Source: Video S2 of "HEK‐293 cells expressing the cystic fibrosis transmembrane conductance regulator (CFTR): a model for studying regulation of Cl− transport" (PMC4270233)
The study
The authors stably transfect human HEK-293 cells, which are not polarized, with the chloride channel CFTR fused to EGFP at its N-terminus, and test how signalling pathways, in particular cAMP, regulate it.

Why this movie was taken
It is the forskolin-treated clip; Video S1 is the DMSO (vehicle) control. Forskolin activates adenylyl cyclase; 10 µM is the study's standard dose. Live cells at 37°C were imaged by confocal microscopy (63× oil objective). Green: EGFP-CFTR. Red: wheat germ agglutinin (Alexa Fluor 594), applied to live cells for 10 min and washed off, used to mark the plasma membrane. Blue: nuclei (live nuclear stain). Yellow or orange indicates overlapping green and red. Single merged panel, 25 frames. The text gives one image every 25 s over 10 min, which fits the frame count. No clock or scale bar is visible in the frames seen; whether any frames precede forskolin addition is not stated.

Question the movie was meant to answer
Where is EGFP-CFTR in the cells, and does its distribution or movement change over time with forskolin?

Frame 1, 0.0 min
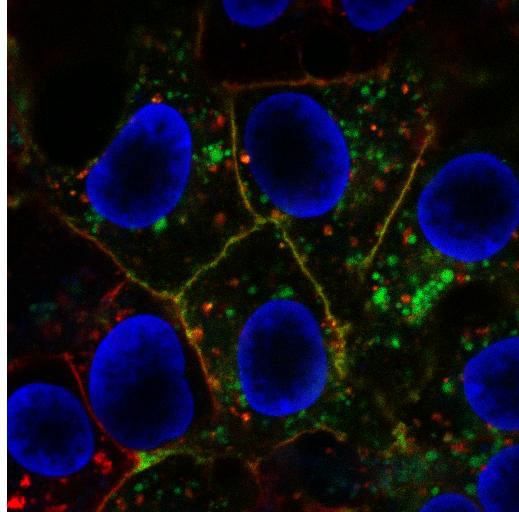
These HEK-293 cells carry CFTR, a chloride channel that conducts only once it reaches the plasma membrane. In general, forskolin makes adenylyl cyclase produce cAMP, PKA phosphorylates CFTR's regulatory domain, and ATP binding then gates the pore; PKA also regulates CFTR trafficking (PMC8240754), and in some cell types cAMP shifts it toward the surface. Fluorescence cannot show gating, so this movie tests only the second possibility: whether the channel's location or vesicle movement changes.

At the start, CFTR already occupies two pools. Where neighbours abut, EGFP-CFTR runs continuously along the borders with wheat germ agglutinin (WGA), consistent with channel at the surface, although at this resolution the two apposed membranes merge and vesicles just beneath them cannot be excluded. The second pool is inside the cells, in many round puncta, some clustered beside nuclei. About two-thirds carry little WGA, so they are probably secretory, recycling or degradative compartments that the lectin has not reached. WGA puncta show that the cells have probably endocytosed labelled surface glycoproteins, so WGA no longer marks plasma membrane alone. Roughly half of those in the CFTR cells also carry some CFTR, and may be endosomes holding internalized channel. Cells at the lower left have WGA-lined borders and WGA puncta with almost no CFTR, indicating uneven expression. Because forskolin timing is unstated, this frame is a reference point, not necessarily an unstimulated baseline.

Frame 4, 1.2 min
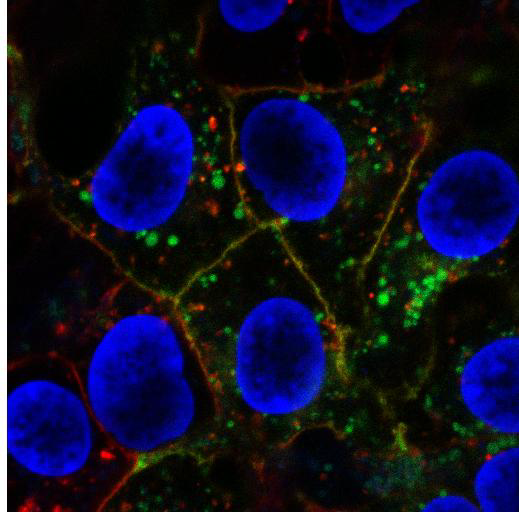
The cells' internal CFTR carriers appear abruptly rearranged between 0.8 and 1.2 min, while the channel at their borders stays nearly steady. Up to 0.8 min, about two-fifths of the brightest CFTR puncta recur at the same place in the next image; across this one step only about one in eight does. Beside the upper-left nucleus, a compact cluster gives way to scattered small puncta and one large one, and below that nucleus another cluster gives way to separate round bodies.

Motor-driven transport along microtubules could separate clustered vesicles. However, in the same step the nuclear stain brightens several times more than in neighbouring steps, nuclear outlines change and a faint border at lower right becomes clearer, so the section has probably shifted and some puncta may simply have come into view. The DMSO clip has a similar break at the same point, so forskolin need not be the cause. Both recordings may have paused there, perhaps for adding the solution; that is a guess, but if right, the images to 0.8 min are unstimulated.

The large cluster below the right-hand nucleus largely persists. Border CFTR shows no gain, so there is rearrangement but no evidence yet of net delivery.

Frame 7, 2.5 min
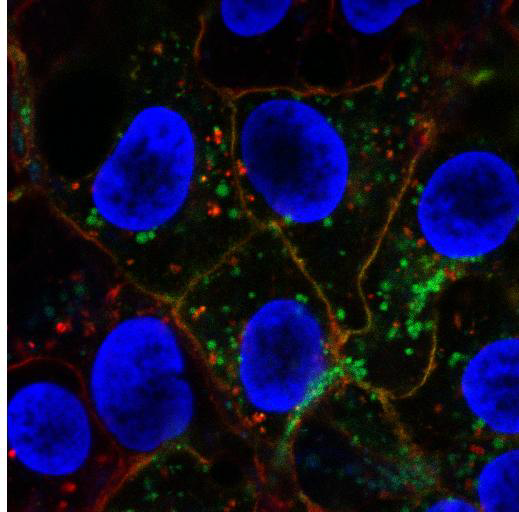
CFTR carriers keep moving over short distances, some gathering rather than scattering. Beneath the upper-left nucleus, the two separate round bodies give way by 1.7 min to a compact group against the nucleus, which persists to 2.5 min. In the central cell, puncta beside the diagonal border change position in every image, while an elongated WGA-rich body nearby barely moves. This mixture of mobile and anchored organelles fits intermittent motor transport with tethering, though individual carriers cannot be tracked.

The largest change is probably optical: between 2.1 and 2.5 min, the right-hand cell's winding border sharpens as the nucleus beside it appears smaller and a CFTR-rich band appears next to that nucleus. A focal shift explains all three better than new membrane or sudden delivery.

Several borders now show less CFTR relative to WGA, but with this shift that does not establish internalization. Net surface delivery remains unsupported.

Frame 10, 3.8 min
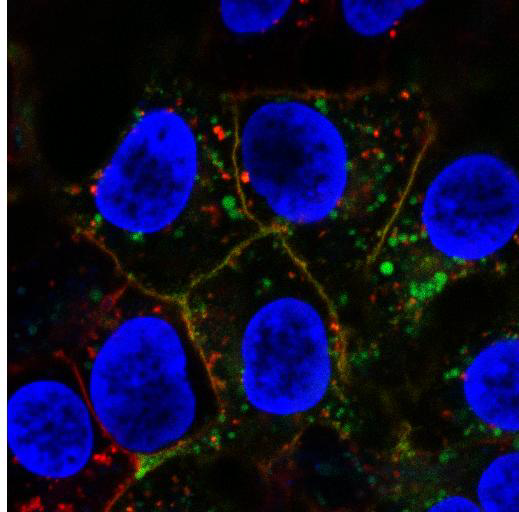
The cells keep shuffling small CFTR carriers while larger CFTR-filled bodies stay nearly still. Beside the lower end of the right-hand cell's border, one large round body holds its place from 2.9 to 3.8 min while smaller puncta between it and the nucleus regroup, ending in a short row. Larger compartments are probably tethered or slowed by drag, while small vesicles make brief motor-driven runs; the row could lie along a microtubule, but none is labelled.

The losses look optical. By 2.9 min, the winding lower border and the CFTR-rich band beside the central nucleus have vanished together, and nuclear outlines have changed. Several borders blur at 3.3 min and sharpen again by 3.8 min, too coordinated and reversible for membrane retrieval. The restored central borders carry clear CFTR with WGA, so the lower CFTR-to-WGA ratio noted at 2.5 min probably reflected focal position rather than internalization. Nothing here shows net insertion or a forskolin effect.

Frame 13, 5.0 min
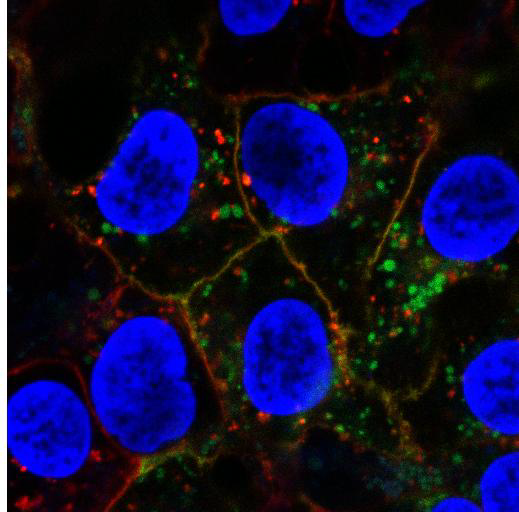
In the upper-left cell, CFTR carriers and an endocytosed WGA compartment come close together without visibly mixing their contents. Between the nucleus and the central three-cell junction, two round CFTR bodies stay paired while changing orientation, and a WGA-rich body draws up beside them, almost touching by 5.0 min. Each keeps its own label, so this could be a brief contact, a possible prelude to fusion, or chance crowding. Such separation is not universal: about a third of WGA puncta in the CFTR cells also carry some CFTR. The pair's persistence supports the earlier picture of large, slow organelles among mobile small ones.

Small CFTR puncta also collect near the lower three-cell junction from 4.6 min. They remain separate from the membrane, and the adjoining borders gain no CFTR; some look more WGA-dominated, but not enough to show retrieval.

At lower right, a winding border returns by 5.0 min as another appears above the lower-left nucleus and nuclear outlines change, again favouring a focal shift over new membrane. Net CFTR delivery to the surface remains unsupported.

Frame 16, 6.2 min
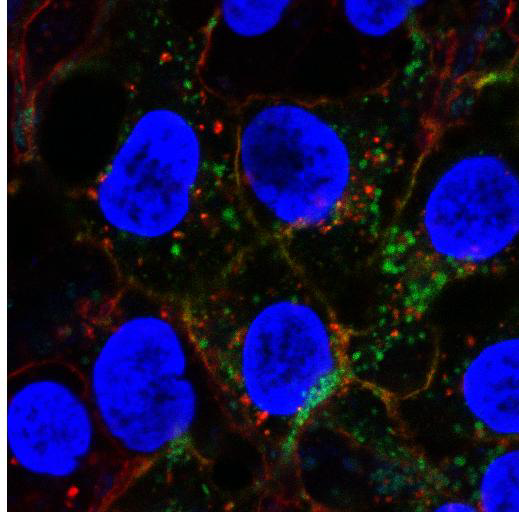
The cells keep circulating CFTR within an internal membrane network, with no clear transfer to the surface. Through 5.8 min, the right-hand cell's perinuclear cluster and the large round body beside its border hold their places, while smaller puncta between the cluster and the lower junction rearrange into a loose diagonal row. This fits short transport runs around anchored compartments, though neither direction nor cargo delivery can be read.

Between the upper-left nucleus and the central three-cell junction, the WGA-rich body stays beside the CFTR pair until 5.8 min but is absent at 6.2 min, with no mixed-label body replacing it. That gives no support for fusion, although either organelle may have left focus.

By 6.2 min, several central borders fade together while other borders, a group of round CFTR bodies and a CFTR-rich band overlapping the central nucleus's edge appear. The section has probably moved through cell depth, exposing existing pools; neither CFTR retrieval nor a forskolin response can be inferred.

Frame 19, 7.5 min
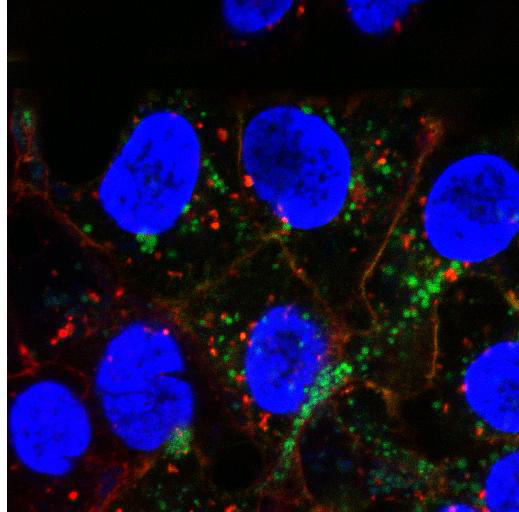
The cells keep large CFTR stores in place at particular depths; little here shows those stores being built or emptied. The CFTR-rich band beside the lower central nucleus is missing at 6.7 and 7.1 min and returns by 7.5 min, now resolved into many round vesicles. The deep cleft in the lower-left nucleus disappears and returns with it, so both were probably outside the section. CFTR and WGA puncta overlying the central nucleus at 7.5 min fit a section near its upper or lower surface.

Beneath the upper-left nucleus, one CFTR body at 6.2 and 7.1 min alternates with a compact cluster at 6.7 and 7.5 min. Both probably persist, one above the other, and the section passes back and forth between them; transport would have to reverse repeatedly to give the same pattern.

The right-hand cell's CFTR cluster persists throughout, though its vesicles rearrange. Central borders sharpen, blur and partly recover without sustained CFTR gain. Across the top at 7.5 min, CFTR and WGA vanish up to a straight scan edge while the nuclei there stay bright, so the focus probably jumped during the scan rather than the cells losing channel.

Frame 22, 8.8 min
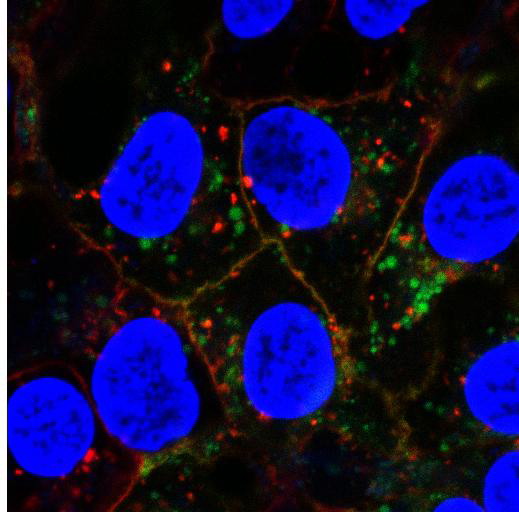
The cells hold both CFTR pools while individual carriers keep shifting, which can be judged because one depth is held. From 8.3 to 8.8 min nuclear outlines match closely. The right-hand cell's cluster and the paired CFTR bodies in the upper-left cell barely move. Elsewhere only about half of the brightest CFTR puncta recur at the same place, against four-fifths of WGA puncta. Most displacements look small, probably short runs or jostling around anchored compartments; the greater persistence of WGA compartments argues that this is vesicle motion rather than a shift of the whole cell. Some of the larger rearrangements I described earlier were probably depth changes.

The central borders carry CFTR with WGA again, but this is recovery of focus rather than insertion. Within the 7.9 min scan, a seam separates faint borders from sharp ones, so the focus jumped mid-image. Below it the lower-left nucleus has enlarged and lost its deep cleft, and the CFTR-rich band by the lower central nucleus is gone.

Between the matched images, border CFTR neither rises nor falls consistently. Balanced insertion and retrieval would look the same, so turnover and gating remain untested.

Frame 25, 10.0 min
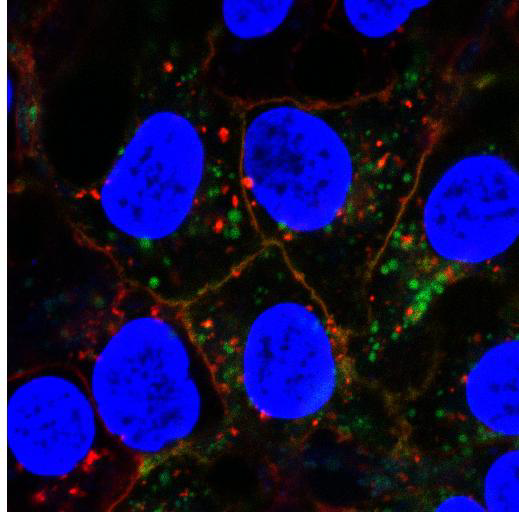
The cells end the movie with large CFTR compartments anchored and small carriers mobile, at a nearly constant depth, so this motion is more trustworthy than most seen earlier. About half of the brightest CFTR puncta recur in place between images, against almost nine-tenths of WGA puncta. Beside the upper-left nucleus, a clump of small CFTR puncta loosens, forms a short row at 9.6 min and disperses by 10.0 min, while the nearby CFTR pair stays put and its lower member changes shape, perhaps as a cluster of jostling vesicles. The right-hand cell's cluster also persists. This fits short motor-driven runs around tethered organelles, though diffusion could contribute.

One round CFTR body appears just below the upper-left nucleus at 9.2 min; by 9.6 min what is probably the same body lies nearer the cell's lower border, having moved about one-seventh of a nuclear length. It then halts, still separate from the border at 10.0 min: approach at most, not insertion.

The central borders end with about half as much CFTR relative to WGA as at the start. The DMSO clip shows a similar fall at steady depth, so EGFP bleaching is the likelier reading than forskolin-driven retrieval. Both pools therefore persist without clear net redistribution. That leaves room for forskolin to gate channels already at the surface, which this movie cannot test.

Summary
CFTR must reach the plasma membrane to conduct chloride, and cAMP could raise conductance by opening channels there or by adding more. From 0.0 min these HEK-293 cells hold CFTR in two pools: at cell borders with WGA, and in numerous internal puncta, about two-thirds of which carry little WGA. Both pools persist to 10.0 min. The right-hand cell's perinuclear cluster stays in place while small carriers beside it rearrange, probably through short motor-driven runs around anchored compartments. At matched depth (8.3 to 10.0 min) only about half of the brightest CFTR puncta recur in place after 25 s, so carrier motion is real; the larger rearrangements at 1.2 min and from 5.8 to 7.9 min are mostly depth changes. A CFTR-rich band beside the lower central nucleus, present at 2.5, 6.2 and 7.5 min but absent at 0.0, 5.0 and 10.0 min, is best explained the same way. Central borders lose roughly half their CFTR relative to WGA by 10.0 min. The DMSO cells show a similar fall at steady depth, so bleaching is more likely than forskolin-driven retrieval.

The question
The movie answers partly. It locates EGFP-CFTR at cell borders and in internal puncta, and shows carriers moving, but no visible fusion with the membrane and no sustained border gain. Large net delivery therefore looks unlikely; small or balanced exchange could be missed. Carriers are more mobile than in the DMSO clip: at steady depth, about 30–57% of bright CFTR puncta recur in place per image, against about 74–99% with DMSO. This cannot be credited to forskolin. It is one field each, at different cell densities and depths; the difference is already present from 0.0 to 0.8 min, before a break both clips share by 1.2 min that may mark the addition; and recurrence later rises, so motion does not speed up. Channel gating is invisible here. In other work on HEK-293 cells, forskolin raised halide entry through wild-type CFTR within the same imaging session (PMC7864054), which fits gating without needing redistribution.

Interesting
First, the CFTR and WGA compartments overlap in part. At the start roughly half of WGA puncta in the CFTR cells carry some CFTR, while those in CFTR-poor cells carry almost none, so it is not signal crossover. Some surface channel has probably been endocytosed with WGA; the WGA-free majority may be biosynthetic, recycling or late degradative. The overlap is fairly certain, its meaning is not, and its later decline may be bleaching, since DMSO shows it too. Rab and LAMP1 markers, surface-tagged CFTR and a cycloheximide chase would test it.

Second, the central cells' border with the CFTR-poor cells above has about half the CFTR-to-WGA ratio of borders between two expressing cells. Each CFTR-positive cell may contribute one of two apposed membranes. Confidence is moderate, since focus affects the ratio. Mixing expressing and untransfected cells would test it.

Third, the upper cells move toward the lower ones between 0.0 and 10.0 min: the upper border and central three-cell junction shift by almost a fifth of a nuclear length and the two upper nuclei by about an eighth, while the right-hand and lower nuclei move less. This uneven displacement argues against simple stage drift and suggests cell movement or volume change. DMSO nuclei, after the shared break, move only a few hundredths of a nuclear length. I am confident of the displacement, unsure of the cause. Volumetric imaging with repeated DMSO controls and a CFTR inhibitor would distinguish them.

